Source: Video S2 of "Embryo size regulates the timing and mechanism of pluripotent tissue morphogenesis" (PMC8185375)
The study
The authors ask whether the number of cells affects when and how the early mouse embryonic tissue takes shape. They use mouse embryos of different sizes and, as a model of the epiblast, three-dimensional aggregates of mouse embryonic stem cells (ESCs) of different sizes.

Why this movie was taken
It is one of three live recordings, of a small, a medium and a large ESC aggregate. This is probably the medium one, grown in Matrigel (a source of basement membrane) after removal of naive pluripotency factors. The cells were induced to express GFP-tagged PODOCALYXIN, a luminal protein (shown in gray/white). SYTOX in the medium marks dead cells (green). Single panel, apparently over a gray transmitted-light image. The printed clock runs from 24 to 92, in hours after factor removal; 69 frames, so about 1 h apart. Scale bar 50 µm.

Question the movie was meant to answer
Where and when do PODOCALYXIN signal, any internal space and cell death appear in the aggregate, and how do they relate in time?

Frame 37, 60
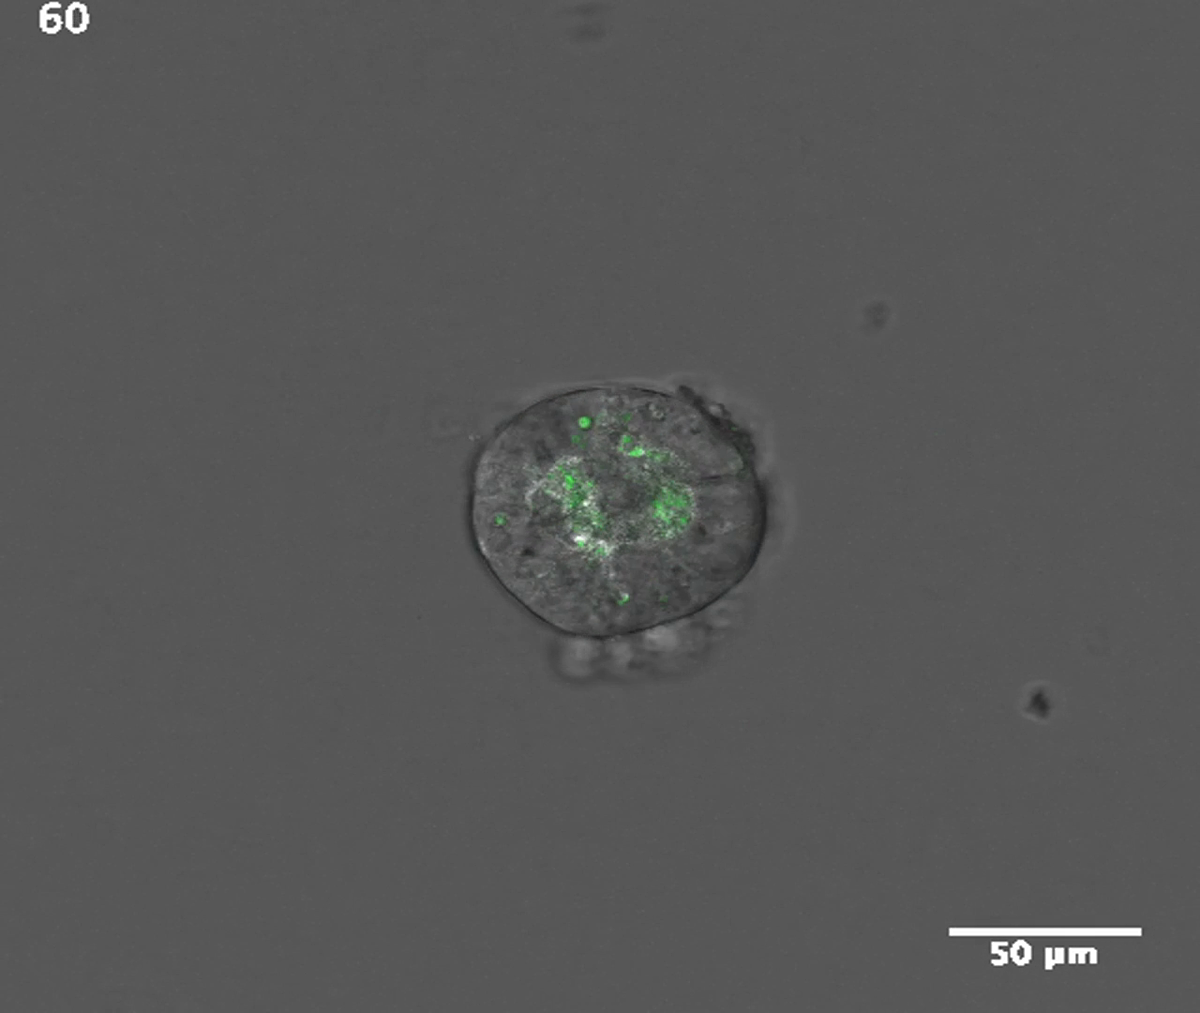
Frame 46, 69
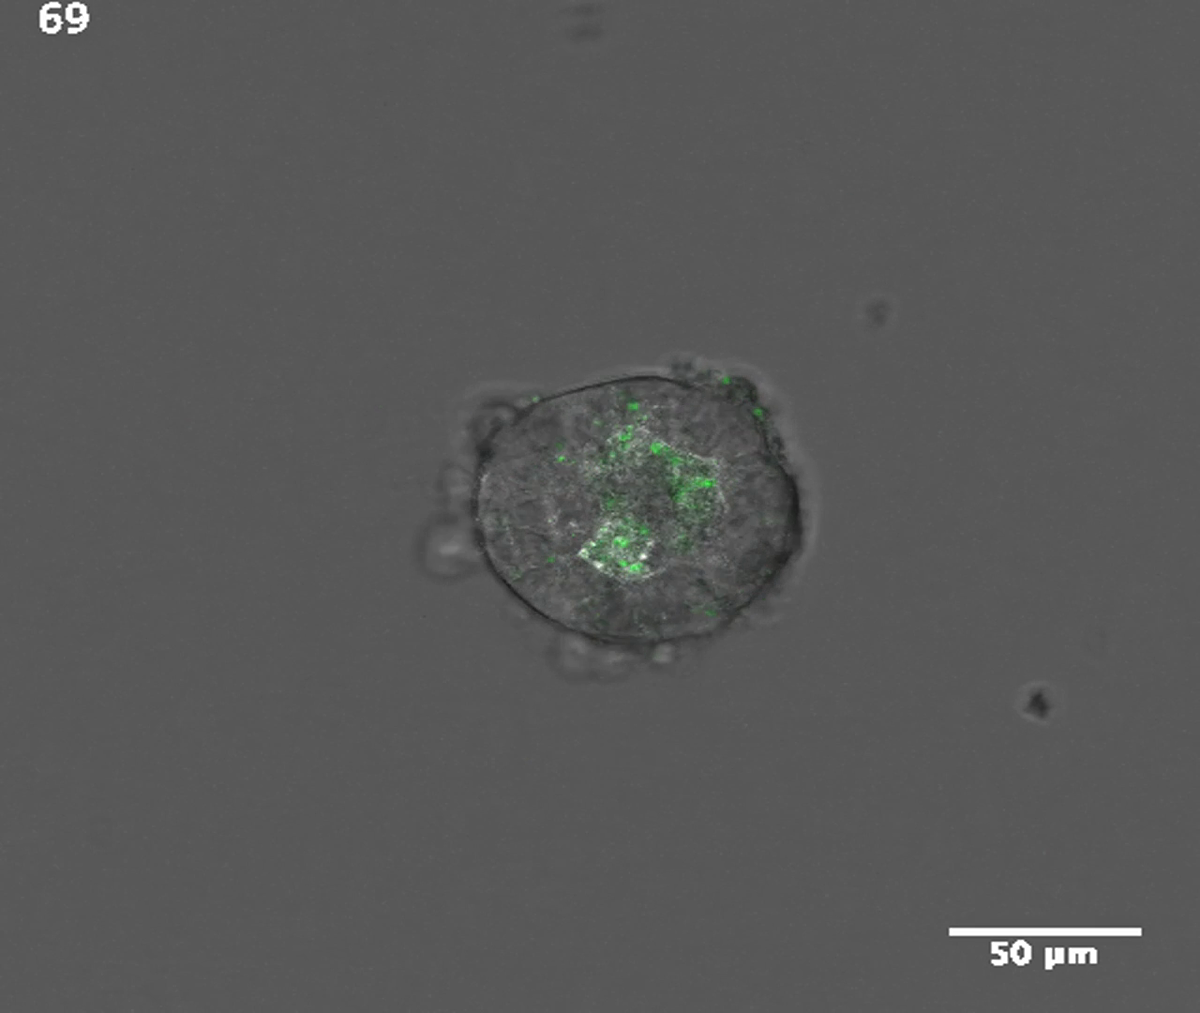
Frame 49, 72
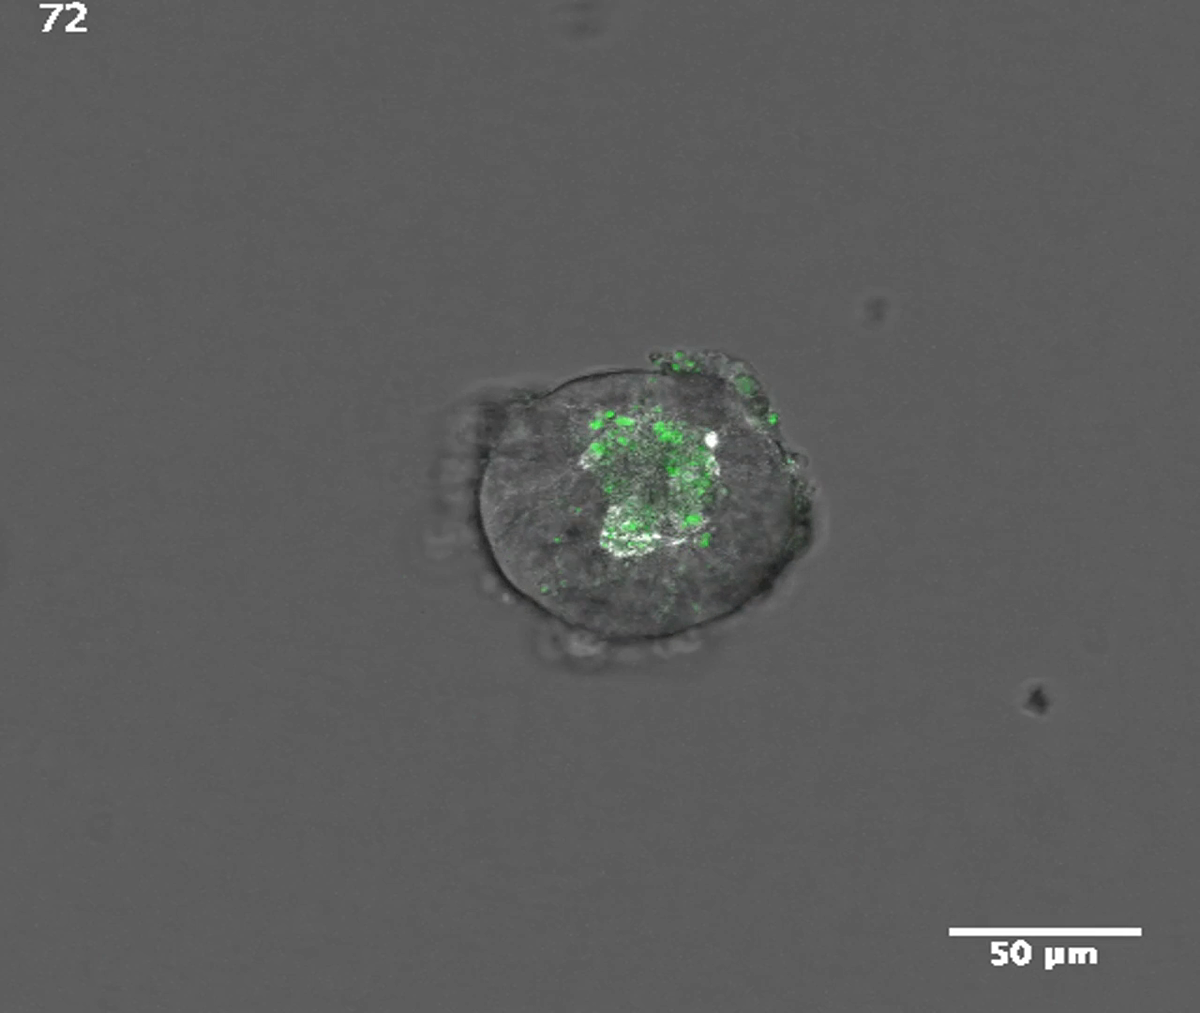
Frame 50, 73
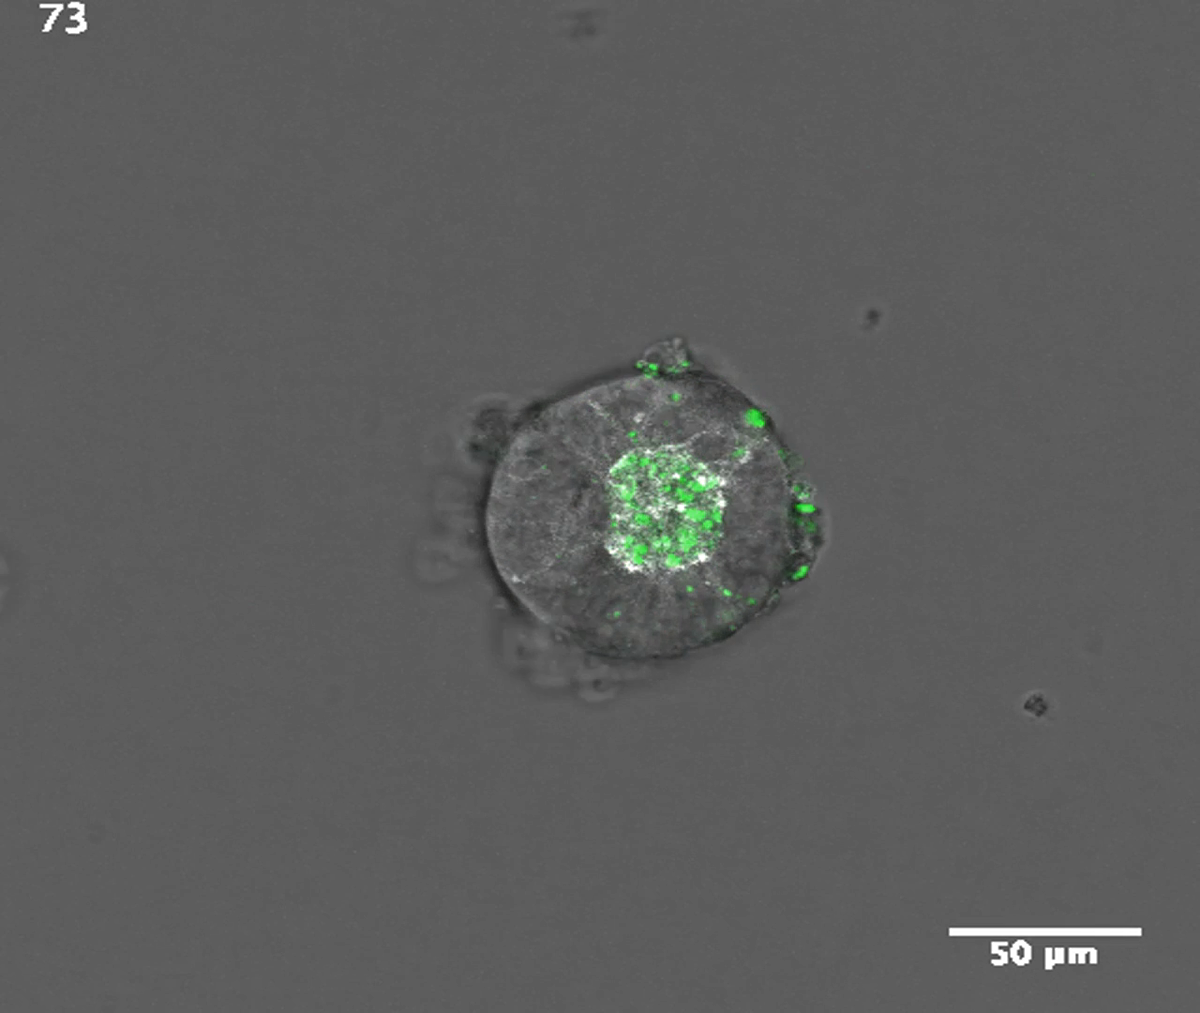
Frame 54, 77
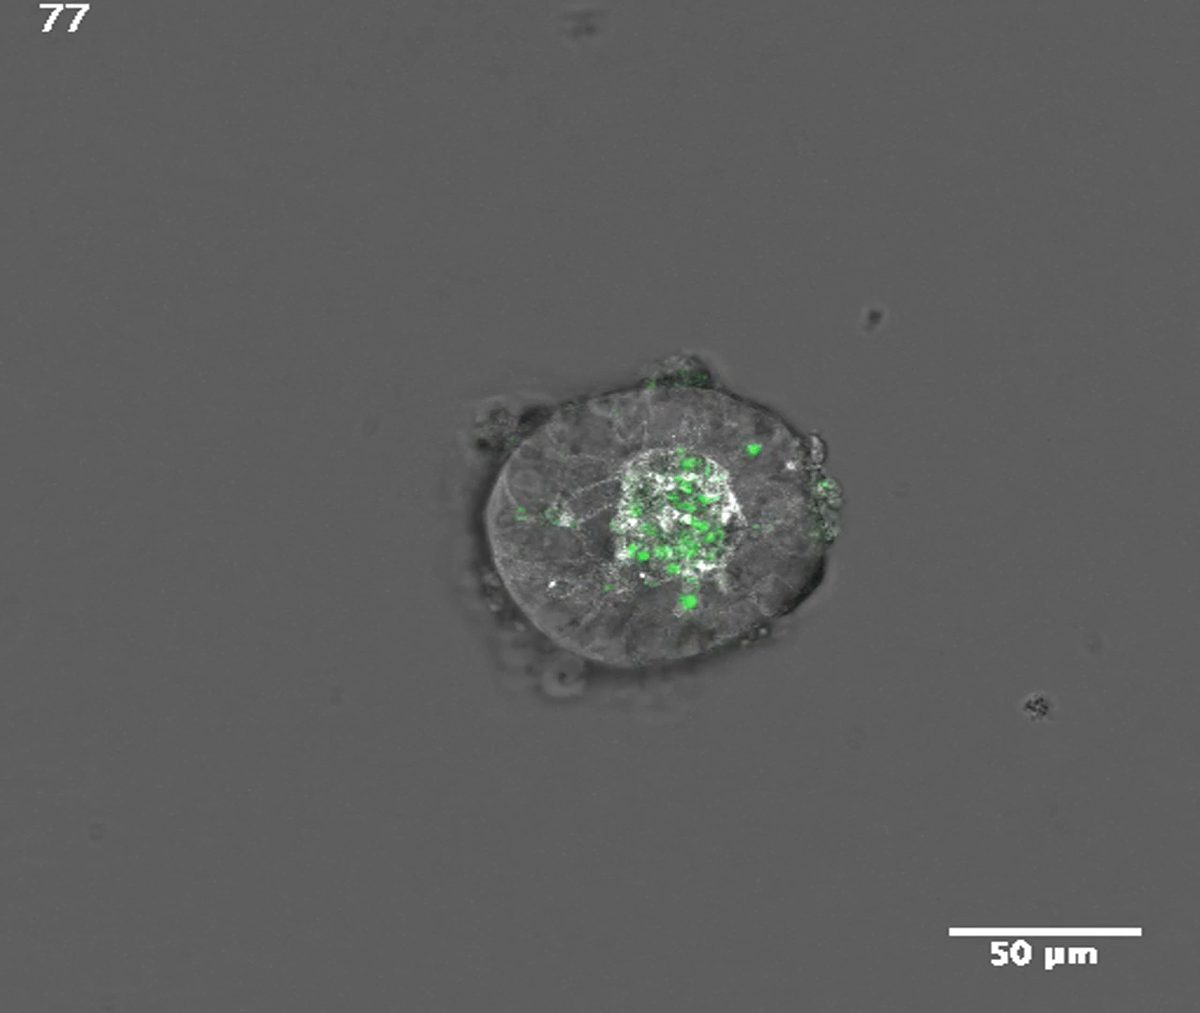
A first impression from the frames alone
Inner mass may be lost from its lumen-facing edge inward, not from the centre outward. Frames: at 60 h two SYTOX-speckled domains flank a duller core; at 62 h SYTOX rings a duller core, and a duller middle is still seen at times to 72 h. Established: diffusion-limited necrosis usually begins deepest in a mass. Inference: an edge-first order would fit loss of adhesion or competition where inner cells border the new apical surface, rather than starvation at the centre. The unstained core could instead be dead material the dye has not reached, cleared DNA or out-of-focus cells.

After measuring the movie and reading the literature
Dull core does not show edge-first death
In one clump of mouse stem cells, dead-cell dye surrounds a duller middle at some hours, but the pattern comes and goes and the movie cannot say where cells died first; two dye-filled cavities with tissue between them is the likelier, though not proven, reading.

The tests this claim most needs cannot be run: single-cell death times, a marker of live nuclei or caspase, and distances in three dimensions. What follows concerns one medium aggregate in one displayed plane.

The dull middle is real. From 60 to 72 h, core green is clearly below the surrounding compartment in 10 of 13 frames. It is not at 61, 64 and 65 h, and it falls again by 67 h. Dead cells do not revive, so movement, rotation or a different optical slice must contribute. A display step and a continuity break at 72-73 h make the final filling unsafe to read.

My preferred reading, about 55%, is two debris-holding pockets with inner tissue between them, later joined. Against equally selected troughs in the outer wall, the bridge has ordinary gray level and texture in 5 of 6 frames at 56-61 h. The same test also went against me: green exceeds nearly all wall troughs in 6 of 6 frames, and PODOCALYXIN is sparser on the bridge-facing side in 10 of 12 comparisons. The two-cluster criterion passes even filled frames. Out-of-plane light or debris therefore remains a serious rival, about 30%. That the bridge cells live is inference. Fixed aggregates show that such geometry occurs: lumens around nucleated tissue in Figs S2A, S3C and S4A. Fig. S3G, from this movie, is outlined by the authors as two lumens and then a curved one.

Does death start at the edge? SYTOX lies nearer PODOCALYXIN than its surroundings in 21 of 24 frames at 49-72 h, which favours the first reader. Yet the difference is at most 0.4 µm in all six frames at 53-58 h, and debris in lumens would produce nearness anyway. At 49-54 h the largest cluster is central in 6 of 6 frames, but the early PODOCALYXIN is central too, so this cannot decide between edge and centre. In the large aggregate SYTOX is richest innermost in 11 of 11 sampled frames to 73 h, then in a middle band in 5 of 6. The small one has no inner mass.

The paper reports fusion of small lumens through death of inside cells, without an order. A review already describes embryoid-body cavitation as peripheral cavities that coalesce while the core is removed. What would be new, cell-level timing in endoderm-free aggregates, is not shown here. Adhesion loss, competition and starvation are all untested.

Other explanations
1. Plane change, rotation or loss of light in debris, about 30% as main cause. For: dullness vanishes and returns (3 of 13 frames not dull), continuity break at 72-73 h, green excess in bridge 6 of 6, weak bridge-facing lining. Against: gray and texture match wall in 5 of 6 frames at 56-61 h.

2. Loss from the lumen-facing edge inward, about 12%. For: green nearer PODOCALYXIN in 21 of 24 frames, including 4 of 4 at 49-52 h. Against: debris in lumens predicts this; no clear excess (at most 0.4 µm) in 6 of 6 frames at 53-58 h; dull core not one-way; the large aggregate is centre-rich in 11 of 11 early sampled frames. The early central signal does not refute it, since the early lumen was central.

3. Unstained or cleared dead core, about 3%. SYTOX reaches the centre from 49 h, but no nuclear marker excludes it.

Starvation, adhesion loss and competition are untested.

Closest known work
Nearest: PMC4409078 (review, opened): cavitation in embryoid bodies never starts from the centre; several peripheral cavities coalesce as the core is removed by programmed death. Same peripheral-to-core geometry; differs in much larger bodies with endoderm, and it does not time single deaths against lumen distance.
PMC8185375 (source, opened): lumens fuse through death of inside cells; no order given.
PMC4048262 (opened): embryoid-body cells without basement membrane contact die; no live order.
PMC3991392: search abstract only; lumen without need for death.
Left as new: only cell-level timing in endoderm-free aggregates, which this movie does not show.

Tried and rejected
Segmentation in a check gave no output; masks in a check had spurs and were replaced by a check, itself approximate at 56-59 h (core ratio 0.89-2.81, the deepest point often falling in a lumen). Dullest-patch comparison looked wall-like at 59-60 h only, not at 56-58 or 61 h where texture is higher; it favours dull patches by choice, so a check added a selection-matched wall null. That weakened my reading and I lowered it from 70% to 55%. A check picked a wrong second cluster at 55 h, so that frame is not used. I had used early central SYTOX as evidence against edge-first death; it is not decisive and I withdraw that. The debris particle focus check missed the particle. Three searches gave nothing closer.

